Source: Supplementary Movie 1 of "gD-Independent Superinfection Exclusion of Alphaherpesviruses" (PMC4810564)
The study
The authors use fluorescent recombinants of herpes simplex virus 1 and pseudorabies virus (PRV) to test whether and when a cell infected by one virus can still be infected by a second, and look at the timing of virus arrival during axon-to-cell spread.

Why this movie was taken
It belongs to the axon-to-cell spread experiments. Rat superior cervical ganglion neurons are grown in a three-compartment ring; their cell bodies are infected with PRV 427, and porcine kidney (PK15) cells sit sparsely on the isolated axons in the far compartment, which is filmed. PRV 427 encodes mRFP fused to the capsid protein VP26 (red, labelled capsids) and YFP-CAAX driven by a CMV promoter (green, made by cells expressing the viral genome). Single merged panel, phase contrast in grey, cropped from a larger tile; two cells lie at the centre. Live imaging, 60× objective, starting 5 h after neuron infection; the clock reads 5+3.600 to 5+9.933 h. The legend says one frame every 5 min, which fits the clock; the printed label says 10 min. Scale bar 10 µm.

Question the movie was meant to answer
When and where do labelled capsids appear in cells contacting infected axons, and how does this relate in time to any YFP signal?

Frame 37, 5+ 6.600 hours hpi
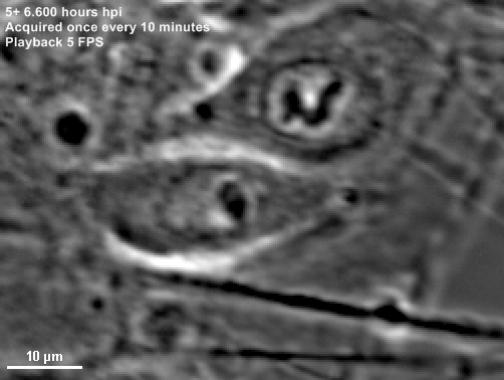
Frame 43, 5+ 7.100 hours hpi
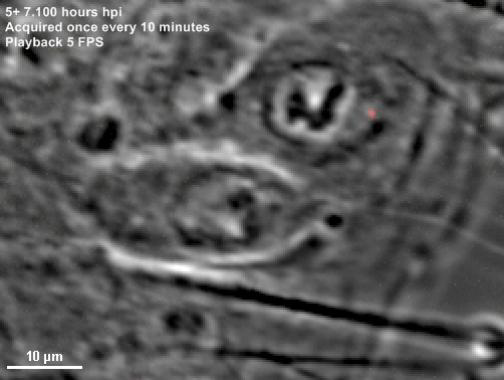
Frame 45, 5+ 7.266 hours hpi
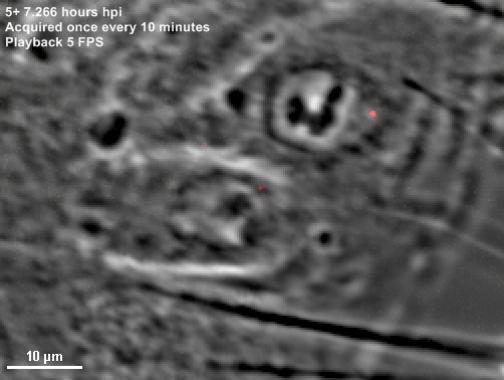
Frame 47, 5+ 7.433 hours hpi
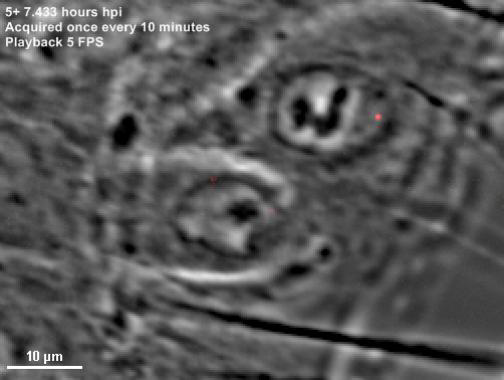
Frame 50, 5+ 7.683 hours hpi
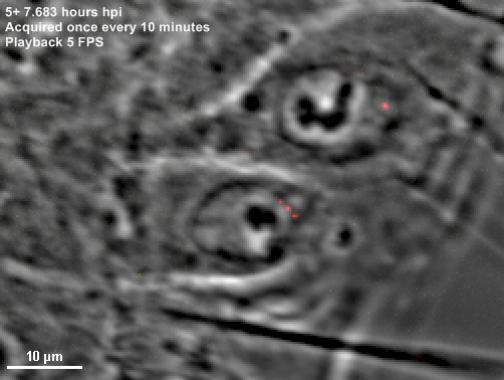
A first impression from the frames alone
Two adjacent cells switch on YFP almost together despite staggered visible capsid arrival. Frames: a punctum recurs at the upper nucleus from about 11.35 h. Puncta are retained at the lower nucleus from about 12.3 h. Cell-restricted YFP-CAAX emerges in both cells at about 13.4 h and rises in parallel, while the left-hand neighbour stays dark. Knowledge: CMV-driven YFP needs a nuclear genome, transcription, translation and fluorophore maturation. Inference: visible arrival does not set expression time here. The upper cell's first capsid may not have released its genome, the lower cell's several genomes may have reached detection faster, or one delivery episode may have infected both cells with unseen capsids. The pair could also be sisters sharing cell-cycle state or residual cytoplasm, so product might pass between them.

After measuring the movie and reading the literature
Two touching cells light up almost together
In one pair of touching cells, virus particles were first seen 55 minutes apart but the virus's fluorescent protein became visible in both within about 15 minutes, which ordinary variation in viral start-up and missed particles could produce, so a single pair cannot show a cause.

What cannot be tested comes first. The claim that visible arrival does not set expression time needs many pairs, z-stacks and raw YFP data. The paper offers one pair, one focal plane and a clipped merged display, so the interpretation is neither supported nor refuted.

What is seen, in 1 of 1 pair: the upper nucleus has no punctum in 32 frames before 11.35 h, intermittent ones in 4 of 8 frames, then one in 19 of 19 frames from 12.02 h. The lower cell has none above background until 12.27 h, then one in 16 of 16. The faint lower spot at 11.85 h is within background and is dropped. First sightings are 55 min apart, but continuous detection is only 15 min apart.

Both cells become visibly YFP-positive at about 13.6-13.7 h. Whole-cell crossings mostly differ by 0-6 min, at most 13 min above the quantisation floor, and by 4-15 min when scaled to final brightness. Artificial delays of 10-50 min are recovered. Against this, some comparisons are less tight: at absolute levels 8 and 12 the bright upper corner leads the lower cell's bottom by 18 and 37 min, and trails its left edge by 15-22 min at 10% and 50% of final. Near-simultaneity holds for whole cells; the order is unresolved. True onset is hidden by the clipped floor. Much of the frame-by-frame parallel rise is shared with the non-expressing left region, so that part is imaging.

Why is inference. In synchronised HSV-1 infection, reporter onset varies by more than 3 h between cells, with interquartile ranges of about 50-55 min, mostly from events inside the nucleus. With that spread, independent pairs start within 15 min of one another in 13-21% of simulated cases. Chance is therefore the minority outcome but ordinary for a chosen pair. Nearly simultaneous productive delivery is the main rival. More genomes in the lower cell is possible. A bridge is unlikely: separate nuclei, a labelled border and no division seen, though sister origin is not excluded.

The source legend says both cells gain puncta before YFP, and Fig. 5B shows the pair. Fig. 5C plots capsid-to-capsid intervals, not YFP timing. The nearest opened paper, PMC5671993, reports the variability but not visible capsids or neighbours in the passages read. What remains new is one joint timing in one pair: real, but of low interest until repeated.

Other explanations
1. Productive arrival was nearly simultaneous (one delivery episode; early upper particle non-productive, not at the nucleus, or a different particle). About 28%. FOR: continuous puncta start 15 min apart; the early upper punctum fades and returns. AGAINST: it returns at the same place, so may be one productive capsid moving in focus. A focus proxy gave only weak support: phase sharpness is lowest in frames 40-41 (48-49), when the punctum is absent, but overlaps in other frames. Untested without z-data.
2. More genomes in the lower cell speed its onset. About 6%. FOR: two to three puncta there by frames 49-52; higher MOI tightened onset in HSV-1 (PMC5671993). AGAINST: 2 cells, no causal test.
3. Shared state or cytoplasmic bridge. About 4%. AGAINST: no division in the 6.3 h shown; separate nuclei; labelled border; the upper far corner is not late (0-7 min from the lower bottom after scaling). Photobleaching needed; cannot be run; sister origin not excluded.
4. Near-synchrony wholly produced by clipping, shared steps or light spill. About 2%. FOR: clipped floor, steps shared with the left region. AGAINST: far-corner signal, artificial lags recovered, lag still 1-5 min at levels 2-5 after subtracting the left region.

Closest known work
Nearest opened paper: PMC5671993 (HSV-1, Ralph 2017; passages read). Same: single-cell time-lapse reporter onset; varies by more than 3 h, and synchronising nuclear entry did not improve synchrony. Differs: cell-free HSV-1, no visible capsid arrival per cell, no neighbour pairs in the passages read. What is left as new: only the joint timing of visible capsid and YFP in one axon-fed pair. PMC5094736 (opened; HIV): several infections give earlier onset by fastest-virus-wins. PMC5676043 (opened; HSV-1): cell cycle, motility and density bias whether expression starts. PMC2426917 (opened): PRV neuron-to-cell chamber, capsid transport; no capsid-to-reporter timing in passages read. PMC3640521 (opened; review): only reference entries returned. PMC4810564 (source, opened). PMC3479527, tried from memory, was not available.

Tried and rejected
Light spill from the lower cell (rejected: far-corner ROI). Blindness of the method to a lag (rejected: artificial delays). Frame-by-frame co-variation as coupling (rejected: the non-expressing left region shares the steps). Earliest green pixels, frames 50-57, as onset (rejected: quantised colour also covers surrounding areas). Frame-40 lower punctum as arrival (rejected: within background rate); the earlier 30 min stagger is dropped. Focus loss as the cause of the upper punctum's gaps (sharpness test inconclusive). Checks failed and a check stopped part-way; reruns were 16 and 34.

